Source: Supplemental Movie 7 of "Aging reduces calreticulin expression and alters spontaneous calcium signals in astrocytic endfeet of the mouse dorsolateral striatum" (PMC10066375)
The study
The authors image spontaneous calcium events in astrocytic endfeet beside blood vessels in acute striatal slices from young, middle-aged and aging C57BL/6J mice, and test which calcium sources feed them.

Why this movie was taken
It is the CPA test in a slice from an aging mouse (20–30 months; age group inferred from the text order). Astrocytes express membrane-tethered Lck-GCaMP6f from an AAV (shown in grey/white; brighter when calcium rises). Red is tomato lectin labelling blood vessels. Single field, confocal, 40x objective. Labels read "No CPA" at the start and "20 uM CPA" at the end; CPA blocks the SERCA pump to deplete ER calcium and was perfused for 15 min before recording. The printed clock runs 0–199 s, recorded at 1 frame per second; it seems to join two recordings without showing the incubation. Whether the "No CPA" part is in normal or zero-calcium solution is not stated. Scale bar 15 µm.

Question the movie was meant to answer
Do spontaneous calcium events next to the vessels differ with and without CPA, in number, brightness or duration?

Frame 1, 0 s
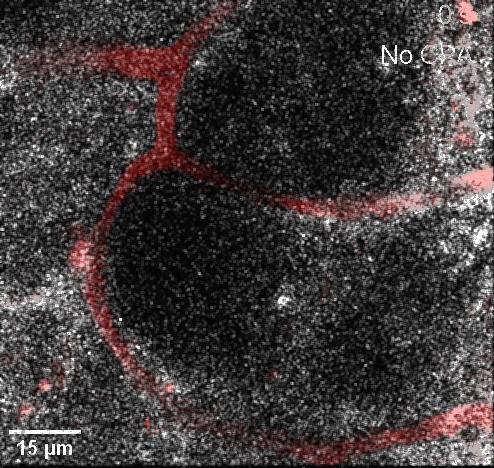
Astrocytes in this aging striatum wrap a branching capillary network with their endfeet, the flattened process ends that help regulate water, ions and vessel tone. Lectin outlines vessels only about 4-5 µm wide, so these are capillaries. Lck-GCaMP6f sits at the astrocyte plasma membrane and therefore reports calcium in fine processes and endfeet, where cytosolic volume is small.

Calcium there can rise by entry through membrane channels or by release from internal stores, including the ER, and pumps then clear it. SERCA refills the ER, so blocking it with CPA lets the store leak empty. Events that need ER calcium should then become rarer, dimmer or shorter, whereas events fed by influx or mitochondria could persist. Depletion can also provoke store-operated entry, so a loss of events is not guaranteed.

At this moment, before CPA, most of the astrocyte membrane gives a low, grainy signal. Brighter patches lie along the capillary segment near the tissue at right, and a compact spot sits in the neuropil between vessels. One frame cannot tell calcium events from membrane that is simply rich in sensor. The large dark territories beside the vessels, tens of micrometres across, are too big for single neuronal somata and are probably myelinated fibre bundles with little labelled astrocyte membrane.

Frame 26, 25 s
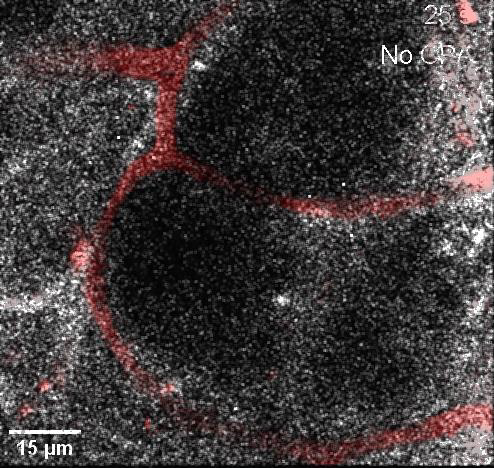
Endfeet in this aging slice are generating strong local calcium rises without CPA, each confined to a stretch of capillary. Along the lower capillary, near its right end, Lck-GCaMP6f brightens from the start, peaks around 7 s over roughly 20 µm of vessel, and is back to rest by about 15 s. A dimmer rise follows inward along the same capillary, arriving some 25 µm away by 11 s, so calcium or its trigger probably travels through the endfoot at a few micrometres per second. The rise and fall over seconds fit calcium entering the cytosol and then being pumped out or buffered. The middle capillary's right-hand endfoot loses about 40% of its 0 s signal by 25 s, so that patch was probably the tail of another event.

At about 22 s the endfeet on both sides of the short vertical capillary switch on together, reaching some 70% above rest at 25 s. The left-hand process is raised at 0-6 s, rests at 15 s and peaks again at 24 s.

The compact spot in the neuropil stays bright throughout, favouring sensor-rich membrane or sustained high calcium. The lectin outline is one still picture laid over every frame, so this movie cannot show whether the capillary responds. The calcium source, influx or stores, cannot be read from this baseline.

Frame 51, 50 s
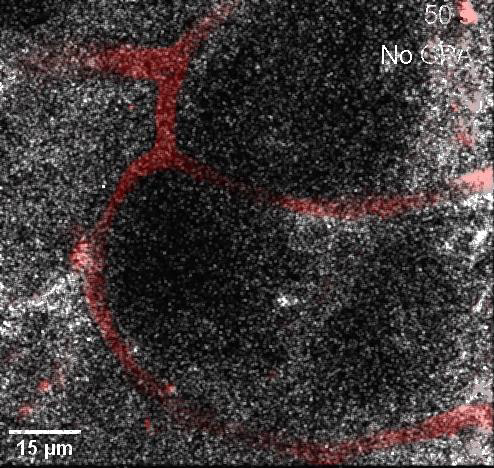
The endfoot on the lower capillary fires again at the same site, so this stretch of aging astrocyte is a repeat source of calcium events before CPA. Lck-GCaMP6f is at rest at about 24 s, rises at the field edge from 25-27 s, fills the roughly 20 µm stretch by 29 s, has shrunk back toward the edge by 33 s and is low again by 38 s. The event comes 22 s after the first, with a rise of no more than about 4 s and a somewhat slower decline. The edge side leads by a second or so and also clears last, so this event probably starts at or beyond the field edge. As before, a dimmer rise moves on inward along the capillary until about 33 s. Clearance is probably by pumps and buffering.

Other compartments keep their own timing. The endfeet flanking the short vertical capillary fade after about 30 s and are back at rest by 40 s, a large event lasting about 13 s at half height. Endfeet beside the left end of the lower capillary fire briefly at 39 s. The left-hand process dims by about 42 s and is bright again at 50 s. This argues against one tissue-wide wave, but influx and store release both remain possible sources.

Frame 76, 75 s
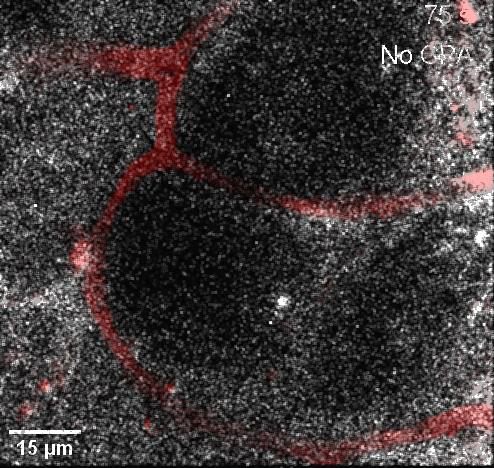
The same lower-capillary endfoot fires a third time, so before CPA this site behaves like a slow, repeating calcium source. Lck-GCaMP6f there is low at 50 s, rises at the field edge at 53 s, fills the stretch by 56 s and is mostly back down by 63 s; its inner end is slightly raised again from about 70 s. The rise takes about 3 s and the decline 6-7 s. Peaks now fall near 7, 29 and 56 s, so the intervals are 22 and 27 s. Such pauses could reflect ER refilling by SERCA or recovery of release channels, but intermittent influx could give the same spacing.

About 5 s after this peak, two other sites fire strongly and at the same moment. Endfeet on both sides of the short vertical capillary reach some 75% above rest at 61-62 s, their second large event, and are back at rest by about 76 s. Endfeet beside the left end of the lower capillary also peak at 61 s and decline over the next 10 s. The two are tens of micrometres apart and did not coincide at 39 s, so a shared trigger or chance both fit.

The left-hand process loses its 50 s brightness, is lowest near 62 s while those endfeet are brightest, and peaks again at 71 s.

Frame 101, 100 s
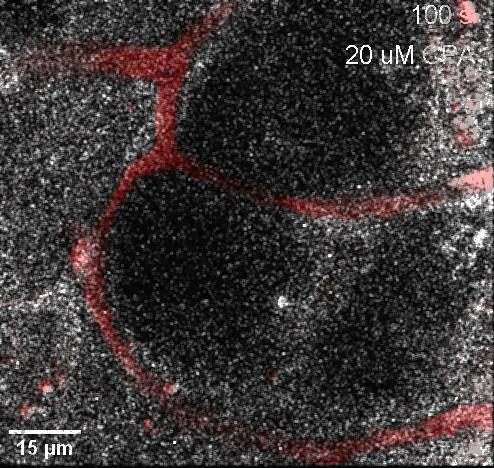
The repeating endfoot completes a fourth event before CPA. Lck-GCaMP6f first brightens on the inner part of this lower-capillary stretch, in a small patch clear by 79 s. It fills the vessel's right end by 83-84 s, fades last near the field edge at 88 s and is low by 92-96 s. The previous two events advanced inward from the field edge, whereas this one probably began inside the field and spread outward, so the site has more than one place that can start it. Its spacing from the last, about 28 s, keeps the slow rhythm.

Endfeet beside the left end of the lower capillary peak at 85 s, close to this event. Those flanking the short vertical capillary start their third strong event at about 90 s, peak near 95 s and are still bright at 100 s; the left-hand process peaks weakly at 93 s.

At 100 s the label already reads CPA, but the tissue is continuous with 99 s: every structure keeps its place and the vertical capillary's endfeet are simply partway down from their event. This frame therefore belongs to the baseline, and says nothing yet about SERCA block.

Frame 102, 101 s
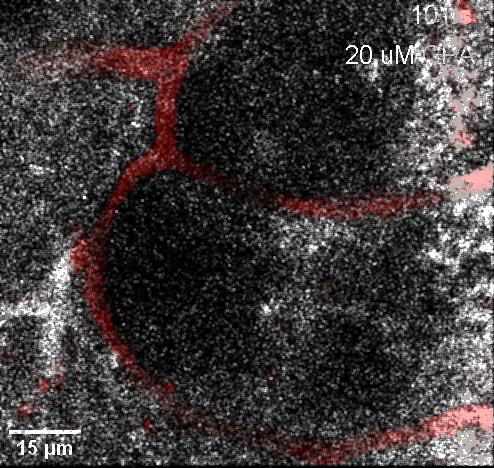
The recording made in CPA starts here, after an incubation the clock omits, so nothing between 100 and 101 s is a fast response. The whole astrocyte pattern, including the compact neuropil spot, sits about 3.7 µm from its earlier position, while the lectin picture stays fixed; the focal plane has probably moved too, and each endfoot must be compared at its displaced place.

Compared that way, the neuropil and endfeet near the right-hand capillary ends are no brighter than before CPA, so their altered look does not show raised resting calcium. The left-hand process differs: its outer arm matches its brightest baseline moments, and the arms at the capillary and below the branch point are about 40% above their former level or more. If the ER is depleted, entry across the plasma membrane, perhaps through store-operated channels, or slower clearance without SERCA could hold calcium high there. A plane that catches more of this branch would look the same.

The endfeet flanking the vertical capillary no longer show the event that was under way at 100 s, as expected after a gap. The dark territories are darker, so a simple rise in gain does not explain the bright process. Later frames must separate transient events from raised resting calcium.

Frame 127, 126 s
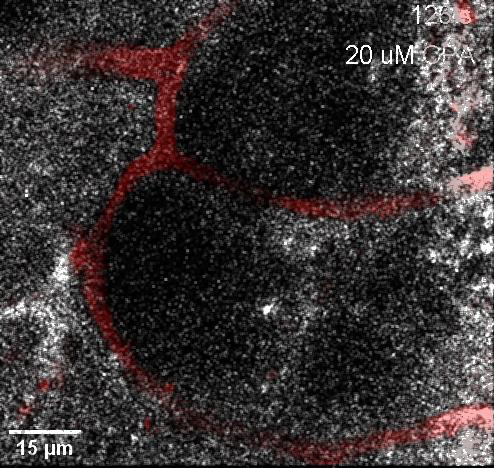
Under CPA, the endfeet along these capillaries produce none of the clear rises and falls seen before. Signal everywhere, dark territories included, drops by roughly a tenth over the first 5-7 s of this recording; a change shared by the whole field is not a calcium event. After it, the endfeet of the vertical capillary, the left end of the lower capillary and the middle capillary stay flat. The left-hand process falls only with that early drop and then holds steady, still above its former resting level.

The lower endfoot shows no fifth event. Its signal rests between its former resting and peak levels and is far from the ceiling, so an event of the earlier size would have stood out. Its intervals were 22-28 s, however, so this silence is barely longer than a normal pause.

Small calcium rises do persist in the neuropil. Two spots near the right-hand field edge, each a few micrometres across, brighten from about 110 s, peak near 113 s and fade by about 125 s, the stronger more than doubling. They lie away from the capillaries. Influx or mitochondria could feed them, and incomplete ER depletion is not excluded. Raised resting calcium is a fair reading for the left-hand process only, and a shifted focal plane could explain that too.

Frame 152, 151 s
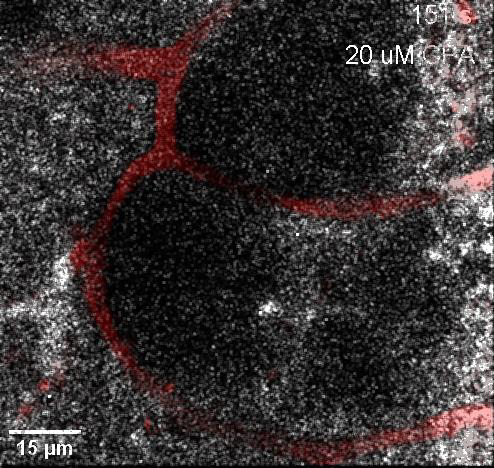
With CPA, the lower-capillary endfoot still produces no calcium transient, and its silence now spans about 50 s. At its baseline rhythm of 22-28 s, roughly two events should have occurred, and the signal has ample room to rise. The endfeet of the vertical capillary and at the lower capillary's left end, which also fired every 20-35 s before, are equally silent. The case that these large endfoot events need a SERCA-filled ER is therefore stronger, although the focal plane may have shifted and there is no vehicle recording.

Local calcium is not static. A small patch of astrocyte membrane several micrometres below the middle capillary stays bright, fluctuating, until about 140 s and then drops over some 6 s. As it fades, other small spots brighten from about 141-143 s: one near the right-hand edge, which had also fired at 113 s, and others in the left-hand neuropil. Such scattered activity fits calcium entry or mitochondrial release, both reported for spontaneous astrocyte microdomain events elsewhere (PMC8533159), but nothing here reports the source.

The left-hand process holds an almost level signal, as expected if its resting calcium is raised or more of its membrane lies in focus. The tissue at the right-hand capillary ends is likewise steady, near its level before CPA.

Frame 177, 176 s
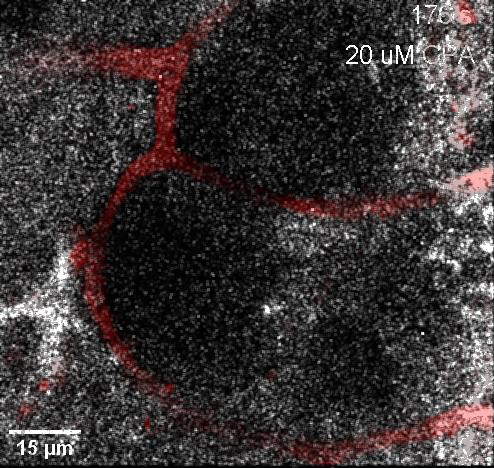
The astrocyte process at the left raises its calcium again under CPA, so this branch can still generate a calcium rise with SERCA blocked. Lck-GCaMP6f there stays level until about 166 s, then climbs from 168 s to near its plateau at 176 s, most clearly at the branch point and along the outer and lower arms; the arm reaching the capillary rises less. Focus drift is an unlikely cause, because the compact neuropil spot keeps its position and brightness.

The rise takes about 8 s, a little slower than this branch's baseline rises, and is similar in size, roughly 30% above its current level. Before CPA it fired four times in 100 s; this is its first clear event in 65 s. Calcium influx, perhaps store-operated, or mitochondrial release could feed it, although incomplete ER depletion is not excluded.

Small events go on in the neuropil: the patch below the middle capillary brightens again near 160 s and 172 s, and a spot above the lower capillary peaks near 153-157 s and 168 s.

The lower-capillary endfoot shows at most ripples of under 10% after about 75 s, roughly three of its former intervals, against rises of 85-90% before. Its dependence on a filled ER is therefore more plausible, and the two sites may differ in calcium source.

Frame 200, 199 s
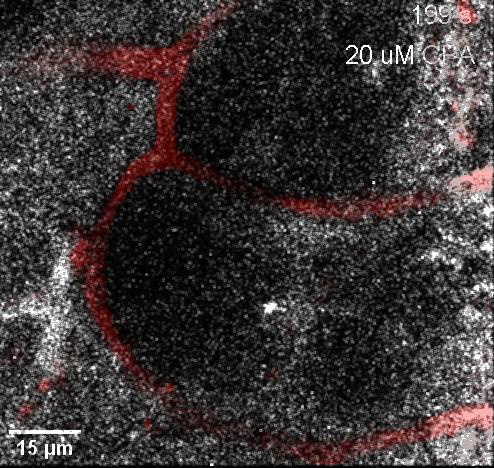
The left-hand astrocyte process now clears part of its calcium under CPA. Lck-GCaMP6f stays bright there until about 188 s, then falls, passing half height near 195 s and still above its earlier level at 199 s. The fall is clearest at the branch point and along the arm leading away from the capillary; the arm touching the vessel had risen less and changes less. The event lasts about 23 s at half height, twice the 10-11 s of most of this branch's baseline events. With SERCA blocked, removal probably relies on plasma-membrane pumps and sodium-calcium exchange, which could stretch the event, although prolonged influx would do the same.

The patch below the middle capillary is quiet by 184 s, while a small spot close to the compact neuropil spot brightens in the last 6 s or so, so small neuropil events continue to the end.

The lower-capillary endfoot remains without a transient through nearly 100 s of CPA recording, as do the endfeet of the vertical capillary and the lower capillary's left end. In this field, then, CPA is associated with loss of the large, repeating endfoot events but not of all astrocyte calcium activity. A difference in calcium source between endfeet and process is only tentative, since a changed focal plane could have moved some endfeet out of view.

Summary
Astrocyte endfeet cover these striatal capillaries, and Lck-GCaMP6f reports calcium near their membrane. Influx or store release raises it; SERCA, plasma-membrane pumps and exchangers lower it.

Before CPA, several sites fire repeatedly. One 20 µm endfoot stretch on the lower capillary peaks at 7, 29, 56 and 84 s, each time rising in a few seconds by 85-90% and lasting about 7 s at half height. Endfeet on both sides of the short vertical capillary fire together at 25, 61 and 95 s, by about 70-75% in the first two. Endfeet at the lower capillary's left end peak at 16, 39, 61 and 85 s, and the left-hand process at 24, 51, 71 and 93 s.

The CPA recording begins at 101 s, after an incubation the clock omits; the 100 s frame is still baseline. The astrocyte pattern is displaced by 3.7 µm. Allowing for that, the right-hand tissue is no brighter than before, and only the left-hand process is clearly brighter. The repeating capillary endfeet stay silent through 199 s. The left-hand process is level, then rises from about 168 s and falls after 188 s. Small neuropil spots keep flickering. The lectin image is a still, so vessel width cannot be followed.

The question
Yes for this field, with limits. Number: three groups of capillary endfeet give 11 clear events in 100 s without CPA and none in 99 s with it; the left-hand process gives four and then one. Duration: that one CPA event lasts about 23 s at half height, against about 10-11 s for most baseline events there. Brightness: its rise, about 30%, is within that branch's baseline range, whereas the 70-90% endfoot rises are gone. What persists is mainly small, a few micrometres across and away from vessels. Lower-endfoot signal stays below the display ceiling, so saturation does not hide events of the earlier size. The plane probably changed at the join, which could remove some endfeet from view, but the lower and vertical-capillary endfeet keep their resting signal or more. One field, with no vehicle or washout recording and unstated bath calcium, cannot establish ER dependence or an age effect.

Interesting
1. The lower endfoot repeats every 22-28 s, independently of most neighbours, and its second and third events advance from the field edge while the fourth starts inside. It may have several local initiation points whose pause reflects store refilling or channel recovery. Repetition and direction are measured; regularity rests on four events. Test with longer recordings, IP3R2-deficient mice and zero calcium.

2. CPA removes large endfoot events but spares small neuropil spots, several of which repeat. Endfeet may rely on ER release while fine processes use influx or mitochondria, both reported for spontaneous microdomain events (PMC8533159). Confidence is moderate for the contrast, low for the source. Test with vehicle controls, z-stacks, calcium removal, and TRPA1 or mitochondrial-pore blockers during CPA.

3. The left-hand process meets the capillary at a lectin-positive bulge, is brighter under CPA and keeps one slow event. The bulge could be a pericyte or perivascular cell, making this a specialised contact. The contact is visible; cell identity and source are guesses, and a focal change could explain the brightness. Test with PDGFRβ and CD206 staining, a calcium-independent membrane label, and Orai blockers.

